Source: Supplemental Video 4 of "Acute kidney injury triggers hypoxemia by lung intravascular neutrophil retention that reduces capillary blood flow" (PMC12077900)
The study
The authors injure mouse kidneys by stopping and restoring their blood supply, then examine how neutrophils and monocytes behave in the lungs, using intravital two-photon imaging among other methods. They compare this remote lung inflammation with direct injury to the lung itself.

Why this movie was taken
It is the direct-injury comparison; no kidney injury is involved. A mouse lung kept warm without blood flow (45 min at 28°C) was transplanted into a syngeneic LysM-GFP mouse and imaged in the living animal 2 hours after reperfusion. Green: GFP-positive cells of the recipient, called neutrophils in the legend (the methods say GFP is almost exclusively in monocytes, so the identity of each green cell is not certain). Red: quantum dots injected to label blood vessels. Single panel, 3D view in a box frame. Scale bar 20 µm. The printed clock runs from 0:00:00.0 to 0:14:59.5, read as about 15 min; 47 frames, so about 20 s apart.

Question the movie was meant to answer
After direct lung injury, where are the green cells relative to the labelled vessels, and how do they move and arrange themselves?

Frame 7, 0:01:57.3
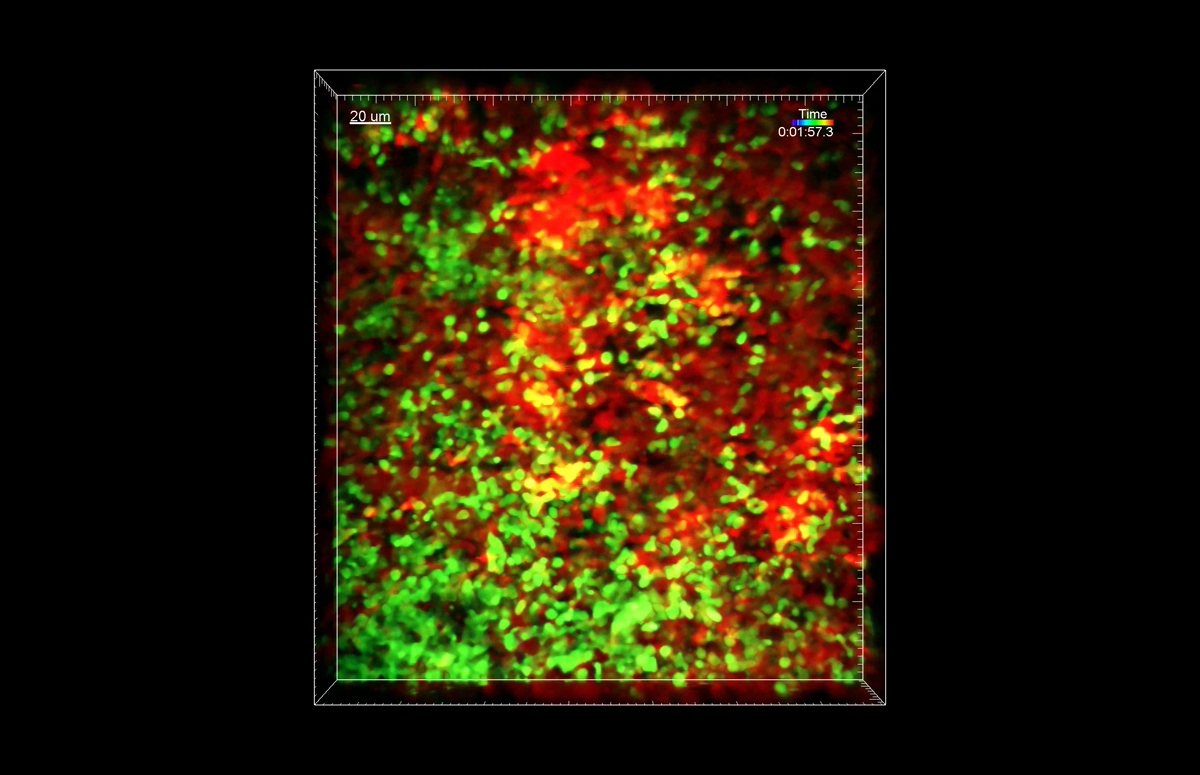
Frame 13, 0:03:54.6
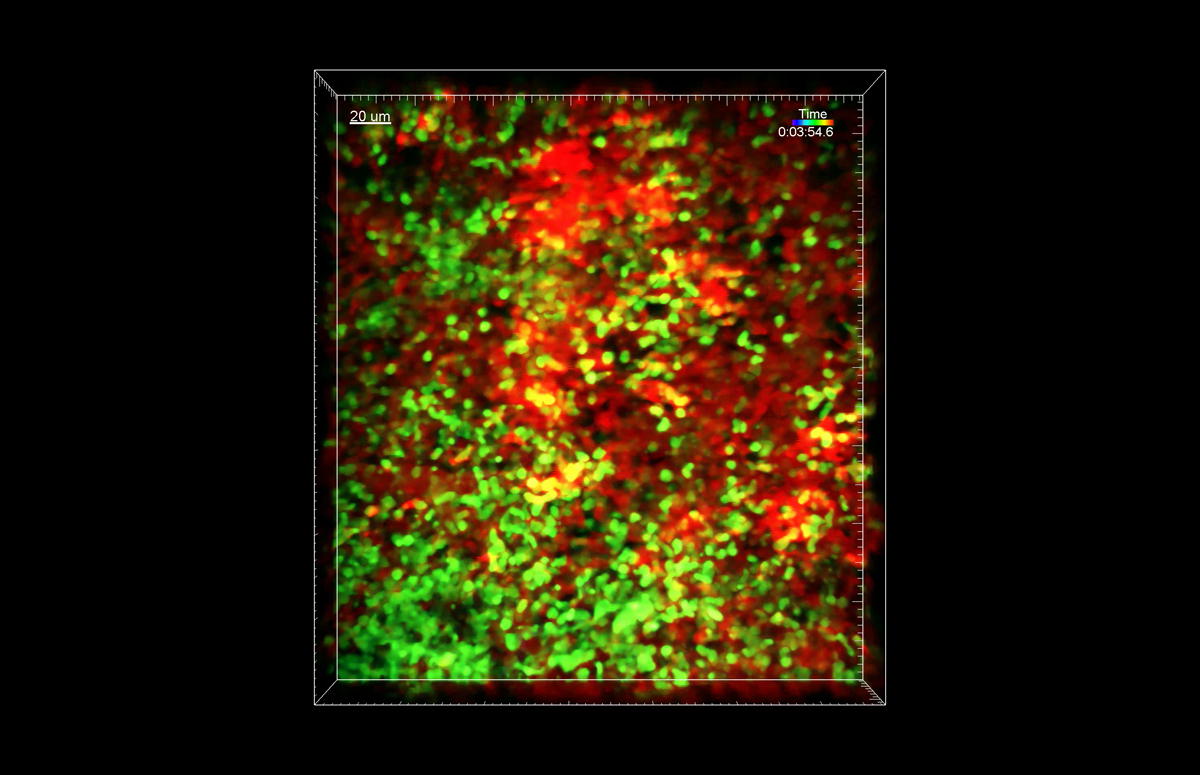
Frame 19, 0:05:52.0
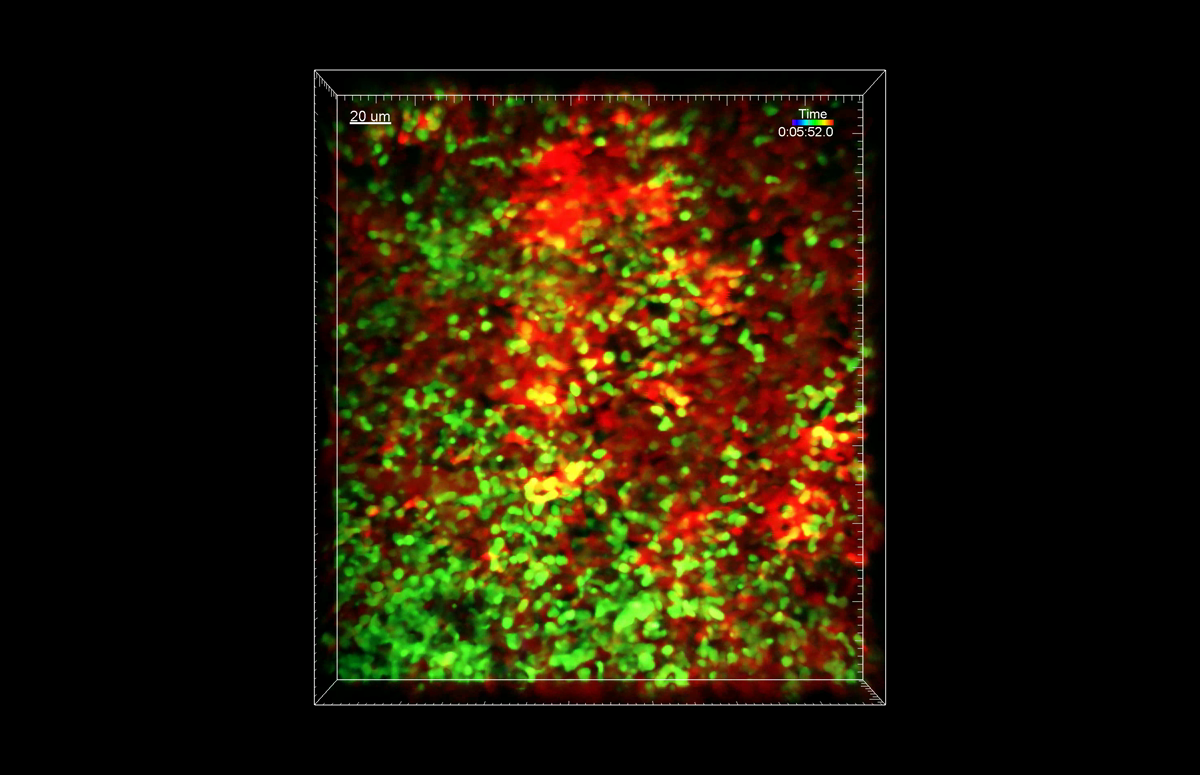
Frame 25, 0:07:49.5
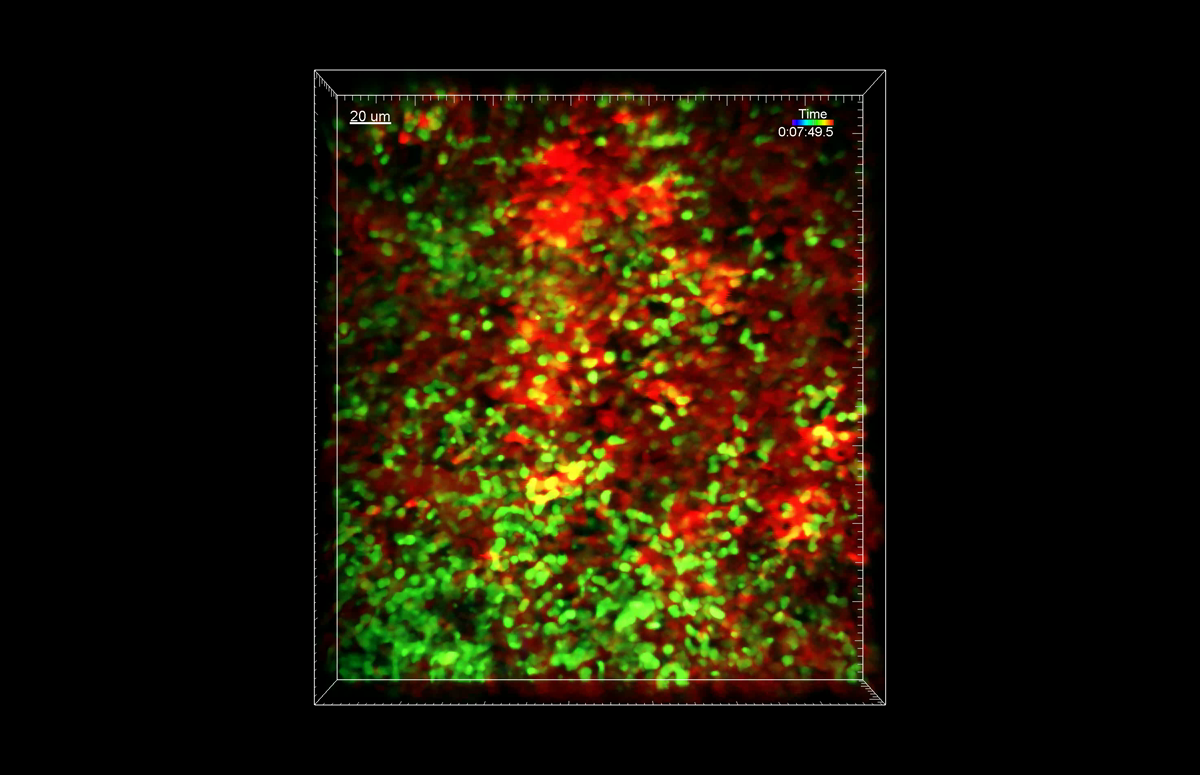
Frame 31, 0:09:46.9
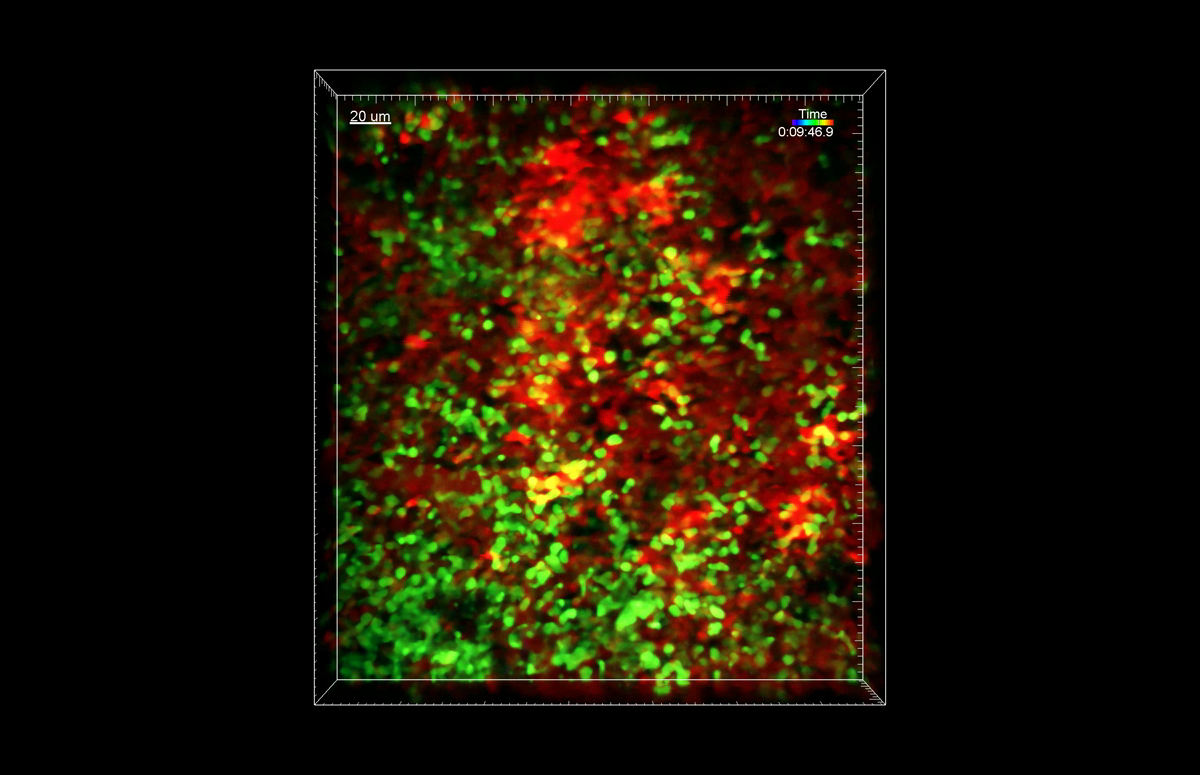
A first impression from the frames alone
Two separate docking spots, not one, seem to be used in varying combinations. Seen: the reused site resolves into an inner spot close to the cluster and an outer spot roughly 15-20 µm away. The outer spot holds a rod, oval or elongated cell in frames 7, 11, 16, 18 and 27. The inner spot is filled in frames 19, 22-25, 28-29 and 40-47. Both are filled in frames 18 and 31. In the sampled frames the outer spot is filled just before the inner one twice (frame 18 then 19, frame 27 then 28). Inference: cells may hop between two narrowings of one capillary, with a fixed direction of travel. If so, an order of stopping could be recovered even though transit is too fast for 20 s sampling. The ordering rests on very few events.

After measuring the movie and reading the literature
Two reused cell stops, but no hopping order
In one injured, transplanted mouse lung, green immune cells repeatedly appear at two places about 15 µm apart, but the timing does not show that they hop from one to the other; one cell was followed crawling straight through the outer place.

The first reader saw two places beside the mid-field cluster where green cells kept appearing, and suggested that cells hop from the outer to the inner one along a capillary.

The places are real as reused spots. After removing slow drift they are about 15 µm apart. The outer one is filled in 10 of 47 frames over 6 visits, the inner one in 26 over 8. Most frames the reader named are right, though three inner ones need a larger measuring disc.

The order is not supported. A cell in the outer place does not predict one in the inner place 20 s later (r = -0.22), and no lag within five frames stands out, over 18 choices of position and size. With the inner place empty, a new cell appeared after 2 of 5 outer-filled and 5 of 13 outer-empty frames. Of two examples, 18→19 fails, because the inner cell was already there and the outer cell had moved only halfway; 27→28 could be a hop or two cells. The test finds planted hops every time if all cells hop, but about a third of the time if 30% do, so rare hopping stays open.

What is seen instead is one cell, in frames 14-19, crawling along a curve through the outer place at about 10 µm/min. That is 1 of 8 visits; four are single-frame. Other cells tend to fall inside this cell's footprint (15 of 23 blobs), but 9% of other places in the crowded field do as well. Signal just above the outer place tends to precede it, yet 8% of comparable pairs are as asymmetric, and the outer place does not lead the midpoint. A shared route is thus my leading reading at about even odds, and chance overlap in a depth-less projection is its main rival. Capillary, narrowing and docking are untested.

Across the field, paired revisited places show a time order at chance (2 of 39), and Video 3 has none among 7. Videos 1 and 2 are too short.

The paper uses this movie only to show extravasation and swarming. The passages, figures and supplementary pages checked report no sites or routes for it. Stop, stretch and resume movement in lung capillaries at a similar speed is described, and site reuse by successive neutrophils, including two sites in series, is known elsewhere. This is an ordinary local example whose main inference is unsupported.

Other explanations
1. Two narrowings of one capillary with ordered hopping (the reader's idea), about 8%. For: 27→28, and objects between the spots in 19, 31 and 35. Against: no lagged correlation; 18→19 fails. Rare hopping stays open; narrowings untested.
2. A branch point between the spots, cells going inward or downward, about 12%. For: a Y-shaped object in 35; elongated objects in 4, 19 and 23 reaching toward (622,510). Inner to lower place at +1 frame has r 0.30, p 0.02, but this is 1 of 11 pairs tried and uncorrected. Against: 35 may be two overlapping cells; midpoint to lower place is r 0.59 at lag 0 (objects spanning both discs) and 0.04 at +1.
3. Chance overlap of unlinked cells, at different depths, in a 3D projection of a crowded field, about 28%. For: 9-18% of field places confine blobs as well; half the visits are single-frame; paired revisited places show time order at chance (2 of 39). Against: the smooth track 14-19 and the repeated use of the same small area in a cell-poor zone. Depth cannot be tested here.
4. Drift, bleaching or a display step alone, about 2%. Drift is smooth and removed; the fade and the step at 35-36 were normalised and cannot fill and empty one spot in single frames.

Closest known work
Nearest: PMC13419584 (opened; preprint). Neutrophils in inflamed lung capillaries repeatedly stop, elongate and resume; mean speed 0.10 µm/s. Same: elongated cells and a similar pace (0.16 µm/s for one cell here). Differs: LPS, resolved vessels; in the passages read, no repeated use of one spot by different cells.
PMC6456621 (opened): two-photon in cremaster; successive neutrophils use the same entry (hotspot I) and exit (hotspot II) sites. Same: reused sites, two in series on one route. Differs: venule wall, labelled layers, long stay between sites.
PMC10407253 (opened): later neutrophils adhere near earlier ones on endothelium under flow in vitro. Same: reuse of an area. Differs: cultured endothelium, no lung.
PMC8437435 and PMC8026186: title and opening of abstract only; endothelial hotspots, and monocyte recruitment in lung transplant injury.
Left as new: only this local example in reperfused transplanted lung; no new principle.

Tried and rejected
Ordered hopping by lagged cross-correlation, raw, detrended and on/off, over 18 placements and sizes: no signal. Single on/off result at lag -5 frames (r 0.31, inner before outer) does not survive the family-wise test (p 0.31). Same-frame exclusion between spots: Fisher p 0.47. Field survey: 2 of 39 pairs both visited at least 5 times show a time order at p<0.05, as chance predicts. Against 1020 random pairs of the same spacing, the outer-inner asymmetry is at the 75th percentile. A specially confined shared path: suggestive only, 9% of field places match it. Planted frequent hops were recovered, so the test works for those.

